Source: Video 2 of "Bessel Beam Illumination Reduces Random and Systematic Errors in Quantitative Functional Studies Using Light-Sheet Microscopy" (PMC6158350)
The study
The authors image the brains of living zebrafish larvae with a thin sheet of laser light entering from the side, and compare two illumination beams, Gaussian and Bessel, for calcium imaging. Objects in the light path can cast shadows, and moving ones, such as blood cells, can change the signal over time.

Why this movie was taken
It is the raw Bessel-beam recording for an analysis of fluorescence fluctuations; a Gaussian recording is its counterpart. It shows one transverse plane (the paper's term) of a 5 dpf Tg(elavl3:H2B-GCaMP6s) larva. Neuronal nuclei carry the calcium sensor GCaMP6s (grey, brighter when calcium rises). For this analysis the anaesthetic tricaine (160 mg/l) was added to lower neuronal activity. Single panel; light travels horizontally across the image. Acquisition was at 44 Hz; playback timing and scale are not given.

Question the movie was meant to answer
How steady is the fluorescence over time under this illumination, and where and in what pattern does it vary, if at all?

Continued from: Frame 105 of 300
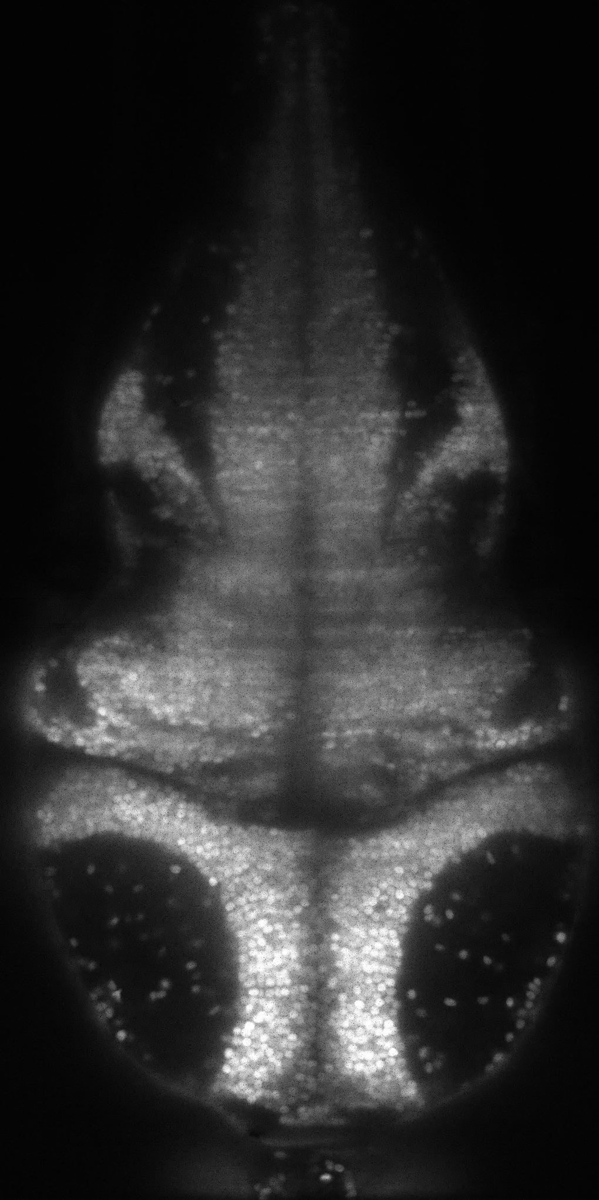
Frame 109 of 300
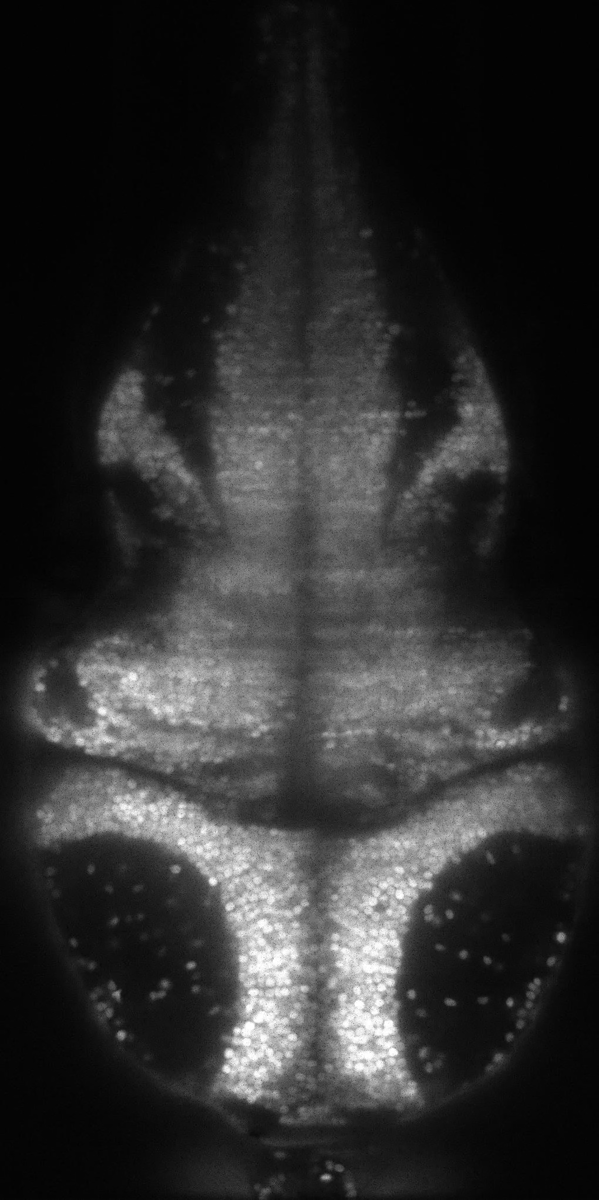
The whole brain brightens in one step at the end of this interval. Tectal nuclei gain about 2%, hindbrain nuclei about 4% and cerebellar nuclei about 5%, so the tectum gains least of the three. A new shared burst of tectal firing would show the opposite pattern. The step falls on the eight-frame rhythm already seen, at frame 109, and reaches every region together, which points to a small return of light.

Tectal neurons therefore keep the calcium level they have carried since frame 2, as far as these frames can tell. A change of a few per cent in their calcium could still be hidden beneath light changes of the same size. The hindbrain streaks stay in place, as fixed structures in the light path would cause.

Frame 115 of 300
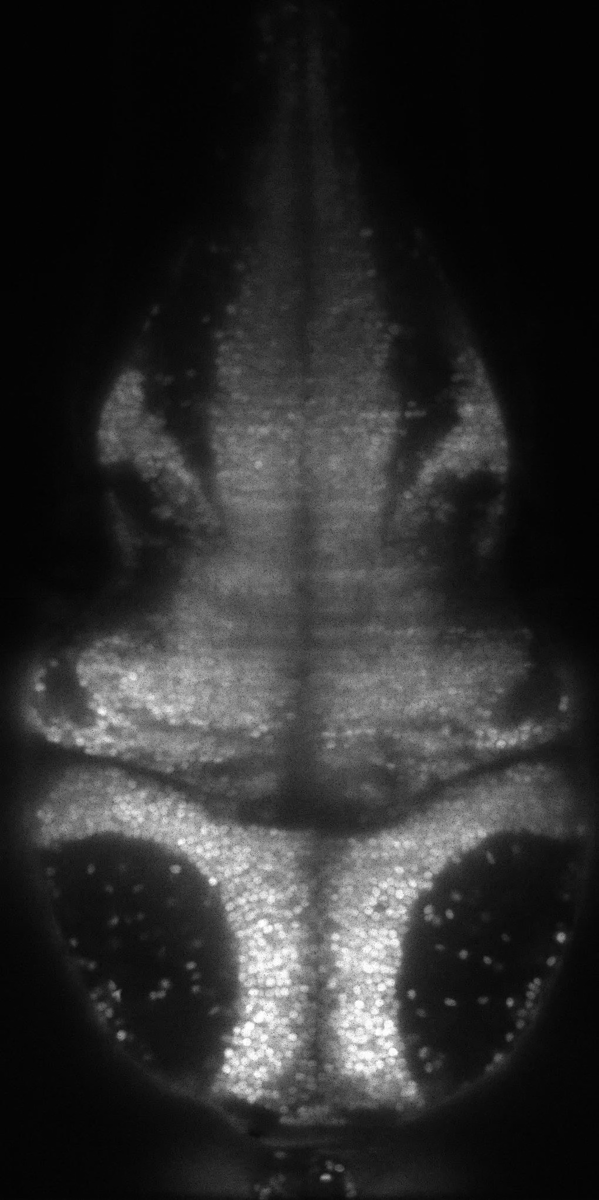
The brain gradually loses the light it had just gained. Over six frames tectal nuclei fall by about 2%, neuropil nuclei by about 3%, cerebellar nuclei by about 4% and hindbrain nuclei by about 5%. The sag follows a brain-wide step, as after earlier steps, and takes every region down together. It is not calcium clearance in the tectum, which changes least, and nuclear GCaMP6s would be slow to show such a quick joint fall.

The tectal cells keep their order of brightness, so the pattern of calcium among them is stable. Shared fluctuations of this size set the limit on what can be read by eye here: a tectal response smaller than about 5% would not stand out. No broad band of neurons darkens and recovers in turn as it did around frame 50.

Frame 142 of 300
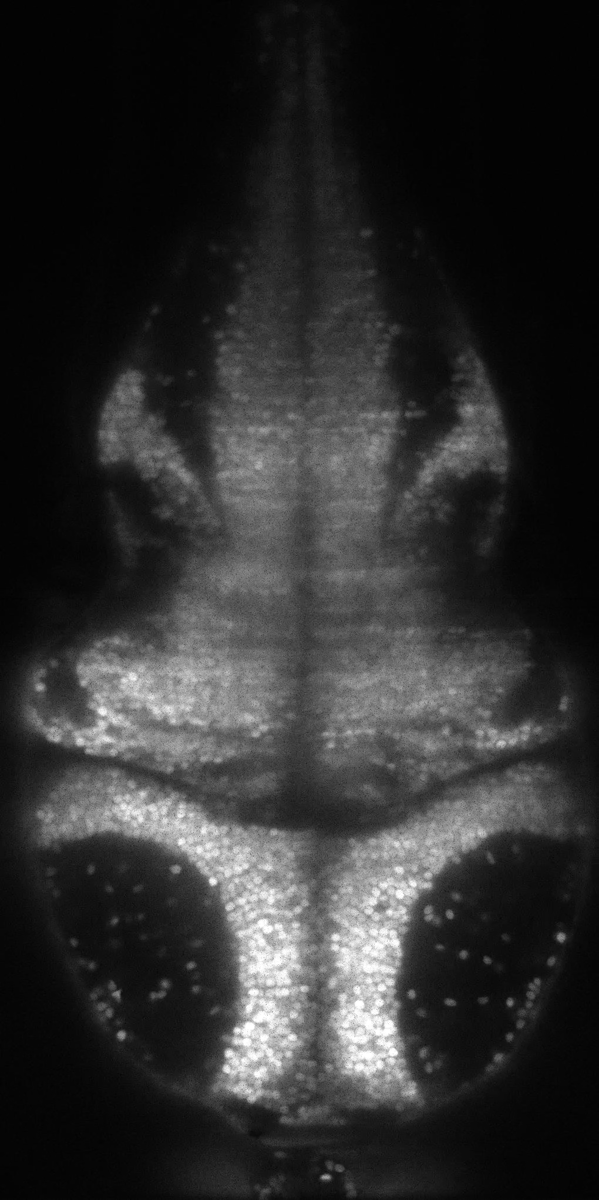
Tectal neurons end this interval about 3% brighter, but neuropil nuclei gain the same and cerebellar and hindbrain nuclei gain 4–5%. The rise is therefore shared across the brain and is no evidence of low-level tectal firing. It does not build smoothly: the brain steps up and sags several times on the eight-frame rhythm, and the interval begins near a low point and ends just after a step.

The middle tectum again shows a thin shadow, drifting toward the head between about frames 117 and 138. It crosses periventricular layers on both sides of the midline and is only about 4% deep. A blood cell moving slowly in a vessel along the beam's way is a reasonable cause. Its steady, straight course differs both from the brain-wide steps, which have no direction, and from calcium signals, which would follow cells.

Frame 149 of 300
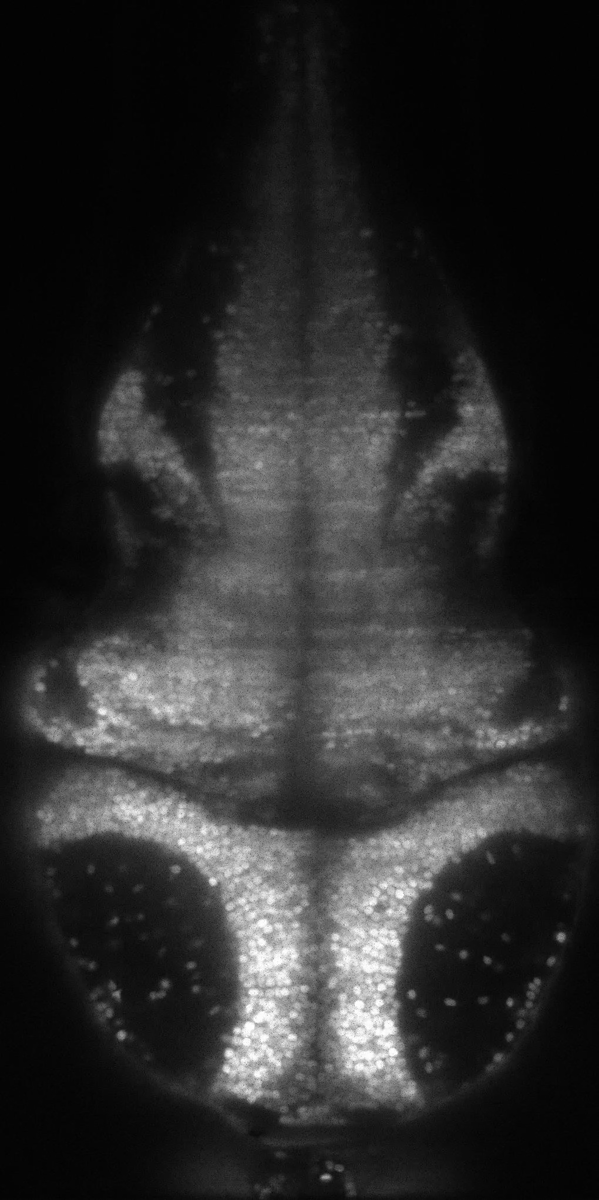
The whole brain sags again after the step at frame 142. Tectal nuclei lose about 3%, neuropil nuclei about 2%, and cerebellar and hindbrain nuclei between 4 and 5%. The tectal neurons show neither a new burst nor clearance of their own, and their ranking of bright and dim cells is unchanged. With a sensor that takes seconds to decay, a stable pattern is what raised calcium would look like over so few frames.

In the cerebellum, a row of brighter nuclei lying along the beam beside the midline falls and recovers by a few per cent with the rest of the tissue. Its alignment suggests that uneven light contributes to its brightness. The hindbrain streaks keep their positions, so the obstacles that cast them are probably fixed.

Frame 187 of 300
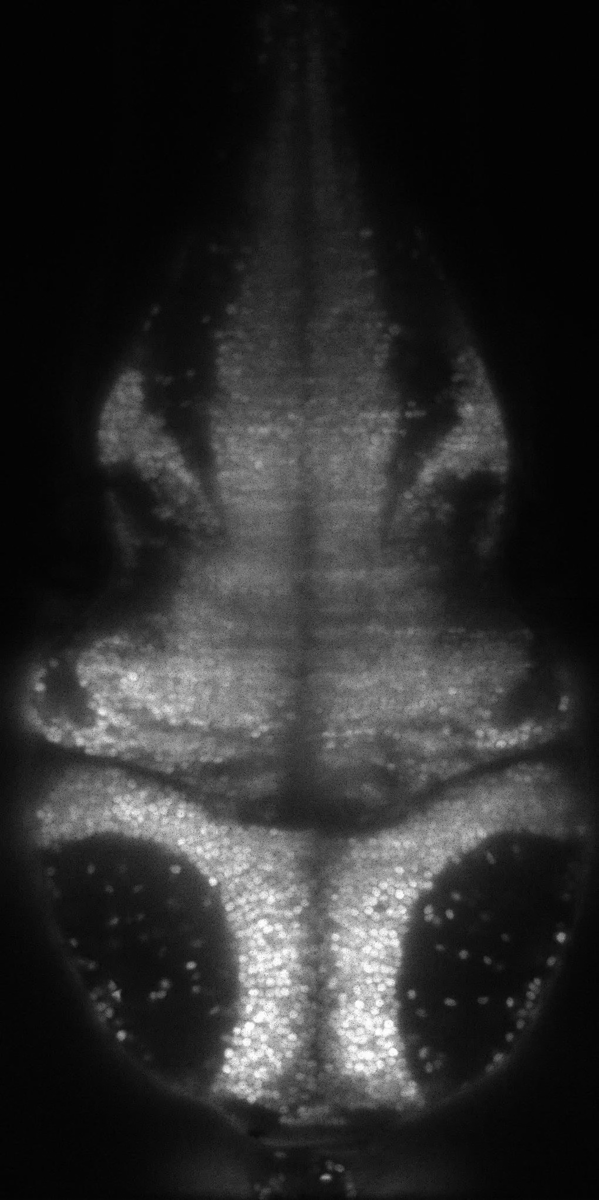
The neurons end this interval close to where they began. Tectal nuclei differ by about 1%, hindbrain nuclei by less and cerebellar nuclei by about 1% in the other direction, all inside the brain-wide flicker. No slow calcium clearance in the tectum can be claimed from this. The same cells stay brightest and none flares.

The flicker itself continues, with each brightening step reaching tectum, cerebellum and hindbrain together. The cerebellar row beside the midline rises and falls with the tissue around it. Thin shadows still drift toward the head through the middle tectum, only a few per cent deep, which suggests that cells keep moving through the circulation under tricaine. One or two nuclei in the neuropil on one side brighten briefly and repeatedly by 20% or more; they return within several frames, too fast for nuclear GCaMP6s, so local bending of the light by passing cells is likelier than firing.

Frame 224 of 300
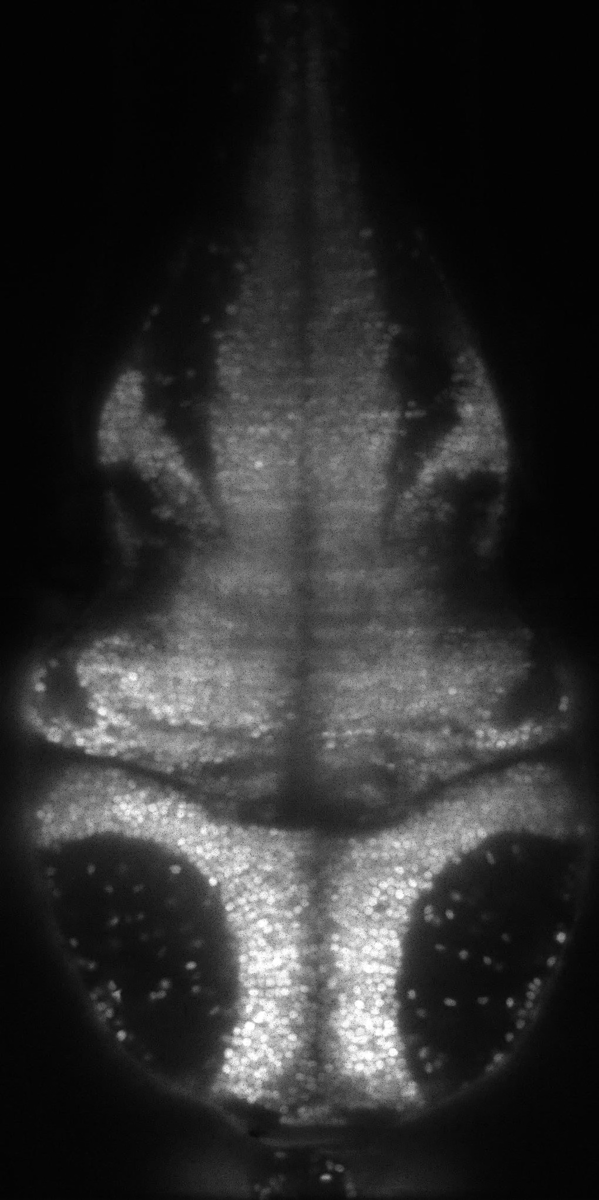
The whole brain brightens by about 3–5%, mostly in one step at frame 223. Tectal and neuropil nuclei gain slightly over 3%, and cerebellar and hindbrain nuclei slightly under 5%. Because the tectum gains least and the step is immediate everywhere, this is more light reaching the tissue and not staggered tectal firing. The tectal pattern of bright and dim cells is kept.

In the hindbrain, one conspicuous neuron jumps by about a quarter between frames 220 and 224, far more than the tissue around it. Firing could do this in principle, but a nuclear sensor would be expected to rise more slowly, and this neuron lies among the fixed streaks. A brief local change of light along its own path is likelier. Faint thin shadows continue to drift toward the head in the middle tectum.

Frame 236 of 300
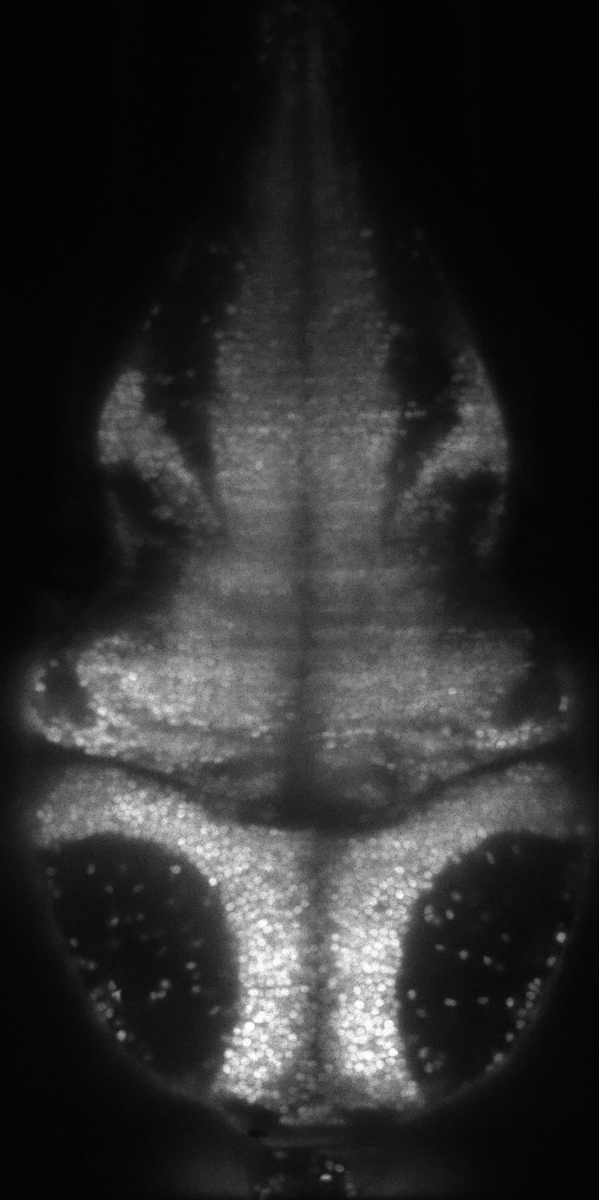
The brain loses most of the light it had just gained: tectal and neuropil nuclei fall by about 2–3%, hindbrain nuclei by about 3% and cerebellar nuclei by nearly 5%. Tectal neurons again move with everything else, so the frames show no balance of calcium entry and clearance particular to them. The ordering of bright and dim tectal cells is unchanged.

The conspicuous hindbrain neuron falls back by about 16%, much more than its neighbours, within twelve frames. A calcium fall so soon after the jump would be quick for nuclear GCaMP6s. Tissue beside it on the same beam path changes with it, though less, so a narrow change in illumination fits better than firing followed by clearance. No broad band of neurons darkens and recovers in turn.

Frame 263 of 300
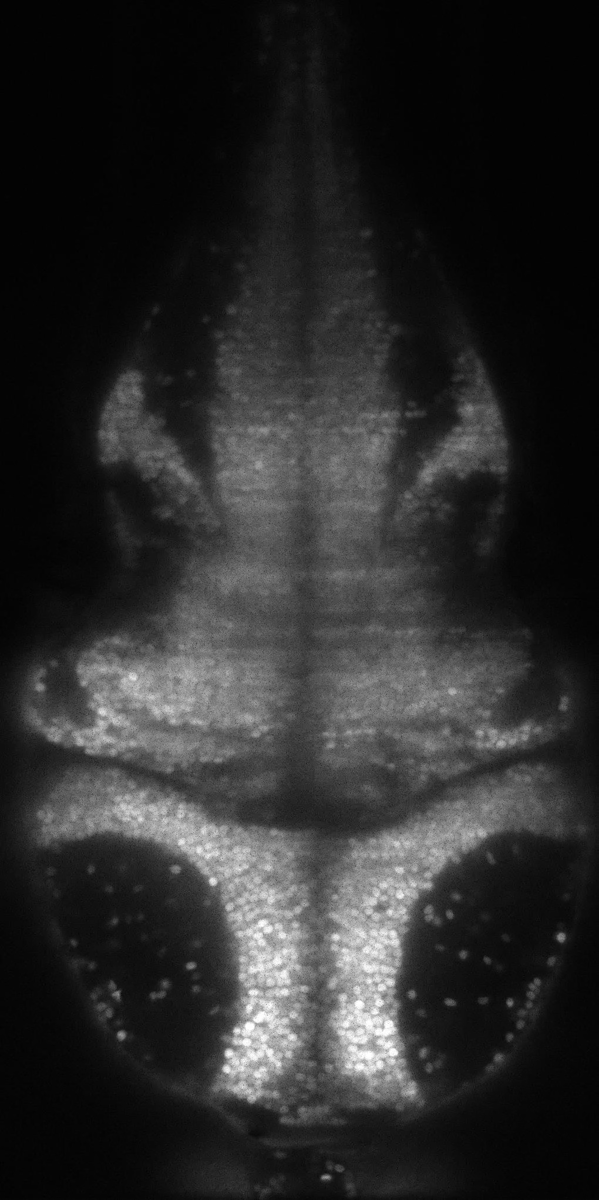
The whole brain dims together by about 4–5% to a low point at frame 263. Tectal nuclei lose slightly less than cerebellar, hindbrain and neuropil nuclei, so this is weaker light reaching all the neurons and not a drop in tectal firing. The same tectal cells stay brightest and none flares.

The thin shadows in the middle tectum are clearer here than in most earlier intervals. Several fine dark and bright lines follow one another toward the head from about frame 235, crossing the periventricular layers on both sides, each only a few per cent different from its surroundings. A file of blood cells passing through a vessel in the light path would produce such a series, bending as well as blocking the beam. The cells themselves cannot be seen. The cerebellar row beside the midline dims with the rest of the cerebellum.

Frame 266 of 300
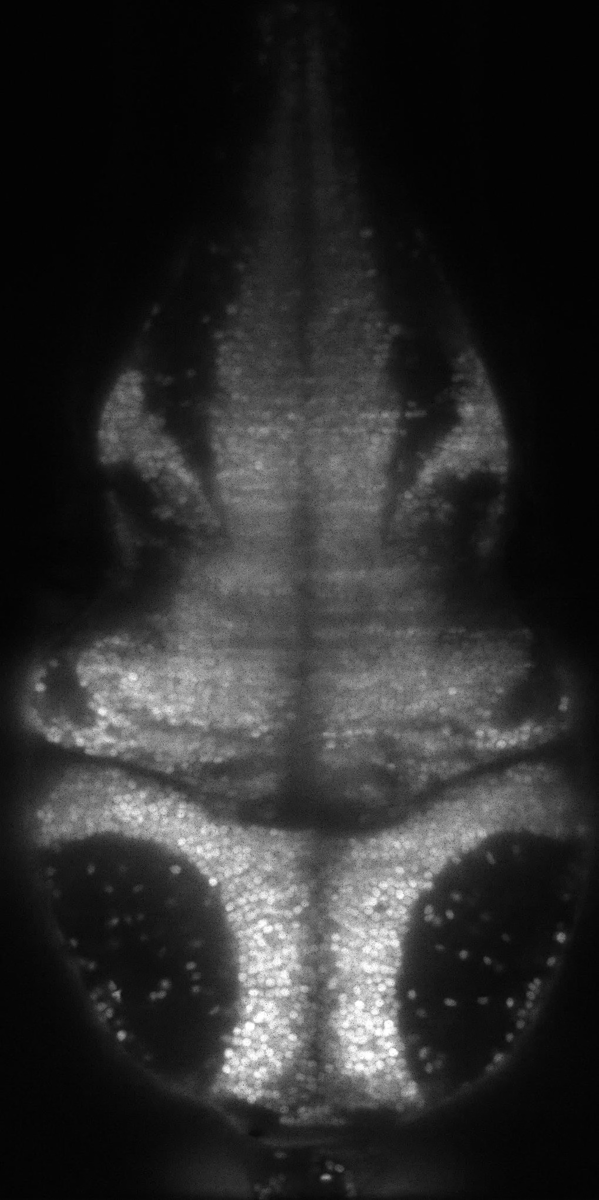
The whole brain brightens again within three frames. Tectal nuclei gain about 3%, and neuropil, hindbrain and cerebellar nuclei between 4 and 6%. The step starts at frame 264, falls on the same eight-frame rhythm and reverses much of the preceding dimming. Tectal neurons gain least, so a renewed burst of tectal firing is not supported; returning light is enough. The step is also far quicker than a nuclear calcium sensor should rise if the frames are 23 ms apart.

The conspicuous cerebellar and hindbrain neurons brighten slightly too, so they do not oppose the rest of the brain. Thin shadows are still drifting toward the head through the middle tectum, independent of this step.

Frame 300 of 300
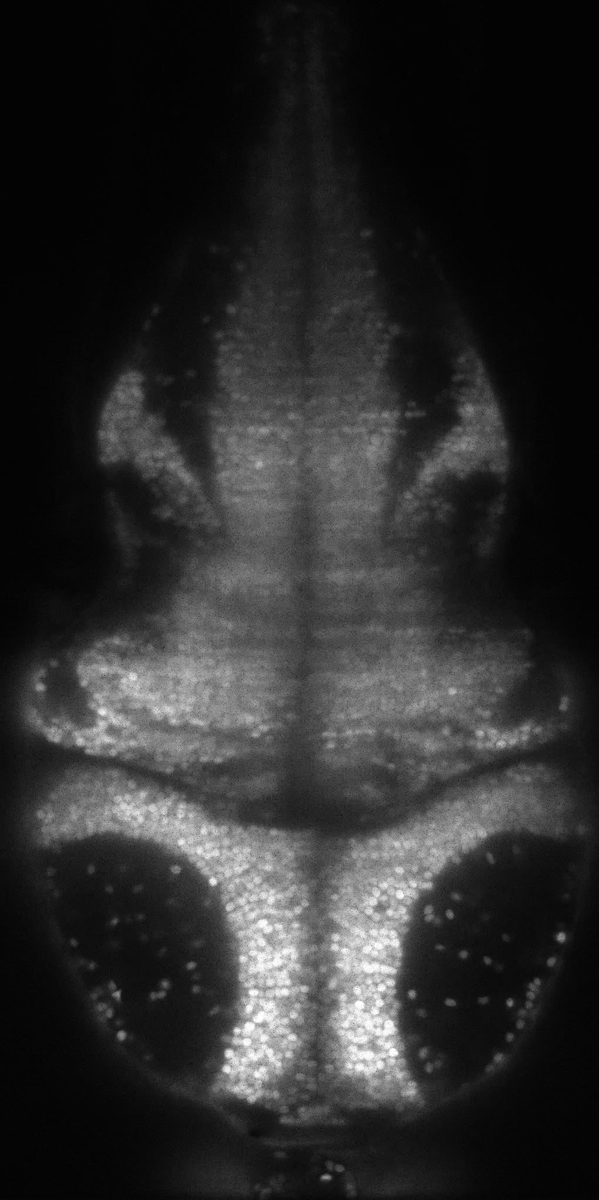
Tectal neurons keep their raised signal to the end, moving only with the rest of the brain: tectal nuclei finish about 1% lower than at frame 266 and cerebellar and hindbrain nuclei about 3% lower. Compared with frames 60–75, every region has lost only about 2–4%, which fits mild bleaching or slightly weaker light. The eight-frame flicker and the faint shadows drifting through the middle tectum continue.

Over the whole movie, the one large tectal calcium difference lies between frames 1 and 2. After that the neurons give a steady picture, with variation set mainly by light: a broad shadow that crossed the brain from hindbrain to anterior tectum around frames 46–56, a brain-wide flicker of a few per cent, and thin shadows about 4% deep in the middle tectum. At 44 Hz the 300 frames last only about 7 seconds, less than two decay times of nuclear GCaMP6s, so tectal neurons that were loaded with calcium would hardly have time to empty.

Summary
In this larva, GCaMP6s bound to chromatin reports calcium in neuronal nuclei, but each signal also depends on the light reaching the cell. Between frames 1 and 2 tectal nuclei brighten by about 40%, unevenly from cell to cell, while cerebellar and hindbrain nuclei gain 14–18%; the tectal excess suggests a calcium difference despite tricaine. No later tectal burst is supported. The whole brain fades by roughly 5–9% from frame 3 to 46 and by 2–4% from frames 60–75 to the end, the tectum no more than the rest. A broad shadow crosses the brain from hindbrain to anterior tectum over frames 46–56, dimming each region by about 10% in turn; the brightening near frame 55 is light returning. The steps near frames 109, 223 and 264 are brain-wide. The cluster in front of the tecta loses about 60% of its signal by frame 48. Time is uncertain: at 44 Hz the movie lasts about 7 seconds, and the first jump is too quick for a nuclear sensor unless frame 1 was captured earlier.

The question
After about frame 60 the fluorescence is steady to within a few per cent (standard deviation about 1–2% in each region), and most of what varies is light. Four patterns stand apart. A broad band passes once, at frames 46–56, too wide and fast for a single blood cell in the brain. The whole brain steps up by about 2% roughly every eight frames; the Gaussian recording has the same rhythm, which favours an instrument cause, though a pulse is not excluded. Thin lines drift toward the head through the middle tectum again and again, about 4% deep, as shadows of moving blood cells should. Individual cells on narrow beam paths, such as one hindbrain neuron, flicker more. In the Gaussian recording of the same plane the thin tectal lines reach about 15–20%, some three to four times stronger by the same measure, so moving shadows are much weaker under the Bessel beam, but not absent. Fixed streaks remain throughout.

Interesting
1. Tectal neurons stay raised on both sides under tricaine. In other larvae with this sensor, a similar dose lowered forebrain activity but did not significantly lower tectal or cerebellar activity (PMC11458748). Visual drive from the laser or spontaneous activity could explain it. The Gaussian recording starts with the tectum already bright, so light onset does not always give the jump. I am moderately confident that calcium contributes, and unsure of the trigger. Compare larvae with and without eyes, and two-photon excitation, with a calcium-insensitive nuclear marker and frame times recorded.

2. The cluster in front of the tecta falls steeply from the start, with a time constant near 30 frames, and does the same from a bright start in the Gaussian recording. If both recordings are from one larva, the signal recovered between them, so permanent bleaching or a lasting focus shift is a poor explanation, and a response to light onset a better one. Pineal photoreceptors hyperpolarise to some wavelengths and depolarise to others (PMC7881645), so the cells must be identified. My confidence is low to moderate. Label pineal and habenula, then apply light steps of several colours while imaging a volume.

3. A few cerebellar neurons on one side start bright and lose about a quarter to a third of their signal by frame 48, more than the cerebellum around them. They could have been active just before recording and then cleared calcium. My confidence is low to moderate, because other bright cells there hold their level and light varies locally. Repeat with light from the opposite side and a second, calcium-insensitive colour.

